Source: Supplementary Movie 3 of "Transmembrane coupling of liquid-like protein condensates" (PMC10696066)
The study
The authors make freestanding flat lipid bilayers across the holes of an electron microscopy grid, add proteins that can form liquid-like condensates, and test how the proteins behave when they can bind both faces of the membrane. There are no cells.

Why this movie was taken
It belongs to the experiments in which spacers under the grid let protein reach both faces. The protein is the his-tagged RGG domain of LAF-1 (1 µM), held on the membrane by Ni-NTA lipids. It is labelled with Atto 488 (green, brighter where there is more protein); both faces contribute to the signal. Membrane: DOPC and DGS-Ni-NTA with 0.5 mol% Texas Red-DHPE, which is not displayed here; the Ni-NTA lipid is given as 25 mol% in the movie legend but 15 mol% in the matching figure legend. Buffer: 100 mM NaCl, pH 7.4. Spinning disk confocal, single panel. Printed clock 0 to 110 s, 12 frames, so about 10 s apart; 0 s is not stated to be protein addition. Scale bar 5 µm.

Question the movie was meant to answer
How do protein regions of different brightness behave over time, and what happens if they meet?

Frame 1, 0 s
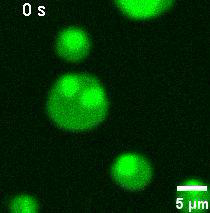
The RGG domain of LAF-1 has separated into protein-rich patches on a freestanding lipid bilayer, tethered by its his-tag to Ni-NTA lipids. In bulk solution, this disordered, arginine- and glycine-rich domain demixes into liquid droplets through weak noncovalent contacts between chains (PMC6065366). Tethering concentrates it in a plane, where its rich regions can stay mobile because the lipids holding it are fluid. Here protein can reach both faces, so the experiment asks whether regions on opposite faces move independently, line up across the bilayer, or fuse when they meet. The grid holes in this study's other movies are hexagons well over 100 µm across, so all these patches probably share one membrane, and the dark surround is its protein-poor phase.

Separation is already complete at clock 0, so the movie does not show how the regions formed. The central patch, about 10 µm wide, is an intermediate-signal layer holding two brighter regions of 3–3.5 µm, less than a micrometre apart. Two neighbouring patches, about 5.7 and 6.4 µm wide, each hold one. The rounded outlines suggest line tension, as in a liquid, but fluidity still has to be shown by motion or fusion. The brighter regions are about 1.9 times the intermediate level above background, and clipping makes that a lower bound. This fits condensed layers stacked on both faces, although a denser layer on one face is not excluded.

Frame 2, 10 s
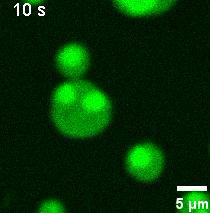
The RGG protein forms mobile domains on a shared fluid bilayer. Over 10 s the rounded patches move in different directions: the smaller upper patch travels about 2.7 µm toward the large central one, while the lower patch shifts a similar distance along another path. Such independent motion shows that the patches are rafts of condensed protein carried on one membrane, and that the dark surround is its protein-poor phase.

The three protein levels fit a protein-poor phase, a rich phase on one face, and brightest regions where rich phases on both faces overlap. The brightest regions travel with their dimmer patches and stay inside them, as expected if overlap across the bilayer is favoured, although summed signal cannot prove which face holds what.

The two bright regions in the central patch shift within it, ending about 0.5 µm further apart, and remain separate. The upper and central patches now nearly touch, with faint signal between their edges; blur across a gap of a few tenths of a micrometre could produce that, so fusion is not established.

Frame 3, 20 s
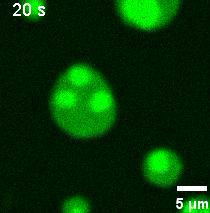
The RGG-rich phase has now fused: the upper and central patches share one continuous, intermediate-signal area with a single outer boundary. The merged patch is egg-shaped, about 10.6 by 12.4 µm, and covers the summed area of its two parents, so the protein layers joined rather than one dissolving into the other. No new bright overlap appears where they met, and the total bright area is unchanged. That points to two layers on the same face: in a companion movie that the authors describe as domains on different sides of the membrane, a bright band grows at the contact instead. The neck has already filled out, probably pulled outward by line tension, but the remaining taper shows that relaxation to a circle is incomplete. This is liquid behaviour, and it settles the contact left open at 10 s.

The brightest regions did not fuse. The upper patch's bright region was carried in, leaving three separated by intermediate-signal protein. If these are overlaps of rich phases on both faces, the phase on one face has merged while its partners on the other face remain apart, not yet having touched. A denser phase within one face could still look similar.

The unmerged lower patch drifts about 3 µm with its bright region still inside.

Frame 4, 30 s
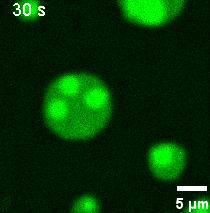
The merged RGG-rich phase has finished relaxing. The egg-shaped patch is now a circle about 11.4 µm across, having shortened by about 1 µm along the fusion axis and widened by roughly 0.6 µm across it at constant area. Line tension at its edge probably drives this by minimising boundary length. Rounding within 10–20 s of fusion supports a fluid protein layer, since a gel would probably have kept the taper.

The three brightest regions remain separate and similar in size. They shift together around the patch by roughly 20°, while the one carried in at fusion moves inward and the other two spread about 0.8 µm further apart. Such shared motion suggests that rotation of the patch or flow within it carries them, although ten-second sampling hides the paths. If these are overlaps across the bilayer, the two faces are coupled, but the regions still have not touched, so nothing yet shows whether they can fuse.

The lower patch drifts about 1.3 µm with its bright region still inside, so the pairing persists.

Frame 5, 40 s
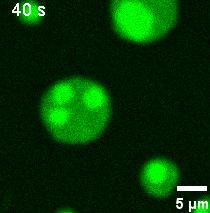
The RGG-rich domains keep moving without any new fusion. The lower patch and the large one entering from above both travel about 3 µm in nearly the same direction, while the central patch moves less than 1 µm. Whole-field drift cannot explain such unequal speeds. Membrane flow could carry the two together, but one shared step does not show it: very large domains in a freestanding bilayer diffuse at a rate set by their radius and the surrounding water (PMC6023006), and by my estimate patches this size would wander 1.4–1.8 µm in 10 s by thermal motion alone.

Inside the central patch, which stays round, the three brightest regions again shift together in the same sense, by roughly 10–20°. Their spacing also changes: two draw about 0.6 µm closer, leaving a narrow strip of intermediate-signal protein, while one of these moves slightly away from the third. They are therefore separate bodies moving within a fluid layer, not fixed points on a rigid disc.

In the large upper patch, the bright region lies at the rim without visibly crossing it. This containment, also seen in the other patches, fits a cost to uncoupling rich phases across the bilayer, though a dense phase within one face remains possible.

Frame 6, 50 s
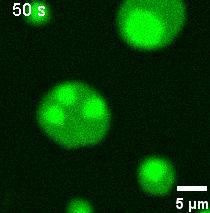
The RGG-rich phase behaves as a deformable liquid sheet. No patch fuses, but the central one, round at 40 s, is now flattened on two opposite flanks and elongated between them, to about 12.0 by 10.8 µm. With no merger to explain this, the edge is being distorted against line tension, by uneven membrane flow or simply by thermal fluctuation of a soft edge; movement during acquisition could also contribute.

Inside it, the three brightest regions turn together by roughly 17–18°, with their spacings almost unchanged, but in the opposite sense to the two previous intervals. This back-turn resembles rotation of the whole protein layer with its passengers. Its reversal argues against a steady circulation and fits random rotation of the patch. Proximity alone has not drawn the closest pair together.

Other patches move unequally: the large upper one travels about 1.7 µm, the lower one only about 0.6 µm, and another enters from below. The bright regions in the large upper and lower patches sit near their rims without visibly crossing them, again fitting favoured overlap across the bilayer without proving it.

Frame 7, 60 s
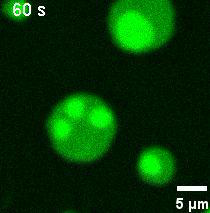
The RGG-rich layer has recovered its shape. The central patch, flattened at 50 s, is again nearly circular and about 11.4 µm across, so that distortion was temporary, as expected if line tension keeps pulling the edge of a fluid layer back to a circle.

The central patch and the lower one move in roughly opposite directions, about 2.5 and 1.7 µm, narrowing the gap between them from nearly 8 to a little over 5 µm. Patches that diffuse independently will sometimes step toward each other, so this need not mean attraction or flow.

The three brightest regions mostly ride along with the central patch, and their shared turning has largely stopped. One lags and ends about 0.7 µm closer to its nearer neighbour, but all three remain separate. In the lower patch, the bright region swings by a little over 50° around the patch centre while staying inside. The brightest regions are thus free to move but remain confined, consistent with favoured overlap across the bilayer, though still not proof of it.

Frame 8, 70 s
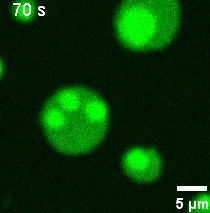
The bright RGG regions are held at the edge of their patches without spilling past them. In the lower patch, the bright region swings about 30° and meets the rim, where it bulges the outline: the patch widens to about 6.8 by 5.9 µm, with a notch where bright and intermediate protein meet. In the large upper patch the bright region was already at the rim, and it shifts along it while the layer moves about 1 µm in a different direction. If these are overlaps across the bilayer, the rich layer on one face can slide beneath the other until their edges coincide, then probably stops because going further would leave uncoupled area. The notch may reflect two line tensions meeting at the rim, though movement during acquisition could also produce it.

The central patch stays round and drifts about 1.7 µm, carrying its three bright regions with no fusion and only small changes in spacing. The lower patch moves about 2.3 µm, now partly in the same direction, so their gap closes only slightly, to about 4.5 µm; the opposed motion at 60 s was not sustained attraction.

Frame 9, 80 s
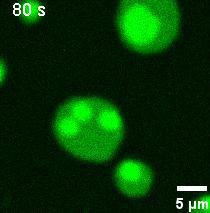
The RGG layers nearly meet, and the central one deforms as it moves. The central patch travels about 2.7 µm toward the lower patch, which moves about 2.7 µm partly across its path. The gap shrinks from about 4.5 µm to about 1.8 µm, with dark, protein-poor membrane still between them, so they have not fused. The central patch has lost its roundness, now about 12.0 by 10.6 µm: two flanks have flattened, leaving a blunt corner near the neighbour. The edge is again displaced faster than line tension restores it, perhaps by flow between the approaching layers or by thermal fluctuation; attraction is not needed, and fast motion during acquisition could add distortion.

Its three brightest regions ride along, and the closest pair draws at least 0.5 µm nearer, leaving edges about 0.2 µm apart, below what blur can resolve, but each keeps its own rounded body.

The lower patch has rounded up and lost its notch, although its bright region still lies at the rim. In the large upper patch, the bright region has pulled back from the rim by about a micrometre and is slightly oval. Rim contact is therefore reversible, as expected if the regions are confined by an energetic cost rather than pinned there.

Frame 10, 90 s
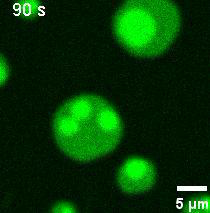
The near approach of the central and lower RGG layers has ended without fusion. The central layer has lost the blunt corner that pointed at its neighbour and is again nearly circular, about 11.3 µm across, so its edge has relaxed within 10 s, much as it did after 50 s. Its centre barely moves, while the lower patch drifts about 0.6 µm. Mainly through this rounding, the dark, protein-poor gap widens from about 1.8 to 2.7 µm. Coming within 2 µm therefore did not commit the layers to merge; their edges probably have to touch first.

The closest pair of bright regions now looks joined by a narrow strip of raised signal, but their centres stay about 3.2–3.4 µm apart and the waist has not filled. Blur could create that strip, so this is contact at most, with fusion unproven.

In the lower patch, the bright region swings about 20° around the centre and stays inside. The large upper layer and its bright region move little and stay together, so pairing persists.

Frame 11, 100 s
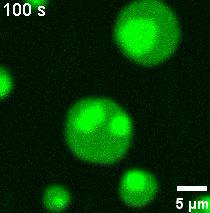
The brightest RGG regions can fuse too. The closest pair at 90 s is now a single oval, about 5.7 by 3.8 µm, with its waist filled. Its area equals the two parents combined, so they coalesced rather than one dissolving. The oval shape shows that rounding by line tension is still incomplete. The strip at 90 s could have been an early bridge or just blur across edges about to touch; fusion itself falls between the two frames. If these regions are overlaps, the smaller rich layers on one face have fused beneath a layer already continuous on the other, so both faces hold liquid protein. A denser phase within one face could coalesce similarly.

The third region stays separate near the rim and travels with the central layer, which moves about 2 µm. The lower patch also moves about 2 µm, leaving the dark gap nearly unchanged, while a small patch below moves nearly 3 µm in roughly the opposite direction. Neighbours moving so differently look like independent wanderers rather than rafts in one current. Their bright regions remain inside.

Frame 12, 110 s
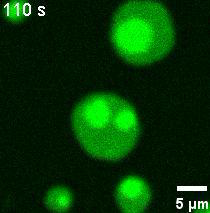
The fused RGG-rich region completes most of its coalescence. The oval formed by 100 s has shortened along its fusion axis and widened across it, from about 5.7 by 3.8 µm to roughly 4.8 by 4.4 µm, with its area nearly unchanged. Line tension is probably rounding a liquid here, as it did for the larger intermediate-signal layer. Protein at both brightness levels therefore fuses and relaxes within tens of seconds.

The third bright region rides with the central layer and ends about 0.4 µm closer to the fused one, but a strip of intermediate-signal protein still separates them. The central layer has a flattened flank, and the upper layer's outline is slightly uneven, as their edges fluctuate or are sheared against line tension.

The lower patch moves away, widening the protein-poor gap from about 2.5 to 3.3 µm, while its bright region stays at the rim without visibly crossing it. Persistent containment supports favoured overlap across the bilayer, but the summed signal still cannot assign protein to a face.

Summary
The his-tagged RGG domain of LAF-1 binds Ni-NTA lipids and condenses into protein-rich liquid regions on a fluid bilayer. By 0 s it has already separated into three levels: dark, protein-poor membrane; intermediate-signal patches; and brighter regions inside them. The likely reading is a rich layer on one face for the intermediate level and overlapping rich layers on both faces for the brightest. The brightest regions are at least 1.8–1.9 times the intermediate level above background, near the doubling that two layers predict, but the summed Atto 488 signal cannot prove this.

The patches wander at unequal speeds. Over the movie their steps are uncorrelated and average 1.6–2.1 µm per 10 s, close to the 1.4–1.8 µm I estimate for thermal motion of patches this size, so membrane flow is possible but not required. The three bright regions inside the central patch turn together one way until 40 s and back by 50 s, as random rotation would produce. The upper and central patches nearly touch at 10 s, share one boundary by 20 s and are round by 30 s, leaving three separate bright regions inside. The merged patch deforms at 50 and 80 s and becomes nearly round again within 10 s each time, as line tension would predict. Two bright regions are within blur of touching at 80–90 s, form an oval by 100 s and are rounder at 110 s, while the third stays separate.

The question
The movie answers the behavioural question clearly. Both brightness levels move as liquid bodies, and regions of the same level can merge when they meet, conserving their area. The intermediate layers fuse between 10 and 20 s and round by 30 s. No bright overlap appears at their contact, so they were probably on the same face, as the movie's legend states. The brightest regions fuse between 90 and 100 s and are still rounding at 110 s. Approach alone is not enough: the central and lower patches come within about 1.8 µm at 80 s, and the gap then widens without fusion.

Regions of different brightness do not blend. The brightest stay visibly inside intermediate patches throughout, even when they lie at a rim, as in the lower patch at 70 s. This fits coupling across the bilayer, but the movie only partly supports that mechanism because it cannot assign protein to a face.

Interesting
1. Bright regions often sit off-centre, near a patch rim; in the central patch all three stay in its outer part. The two edges may attract weakly, perhaps through membrane bending or shared line tension. I have low to moderate confidence, since random wandering could look similar, and the large upper patch's bright region left the rim by 80 s. Tracking radial positions in many patches and comparing them with a diffusion model would test this.

2. Patches clearly in view contain at least one bright region, covering about 24–31% of the area in the larger ones but only about 13% in the small patch entering from below. Unequal protein binding on the two faces, with rich layers paired across the bilayer, could explain this. The pattern is fairly clear, but its cause is uncertain. Labelling protein added to each face with a different dye, while varying the dose, would reveal which face holds what.

3. The three bright regions shared a patch from 20 to 90 s before two fused, although fusion and rounding were quick once they touched. The closest pair came within about 0.6 µm at 40 s and stayed apart for another 50 s. Encounters, rather than merging, may limit coarsening. Confidence is low with one such event; faster imaging of many pairs would separate waiting time from fusion time.

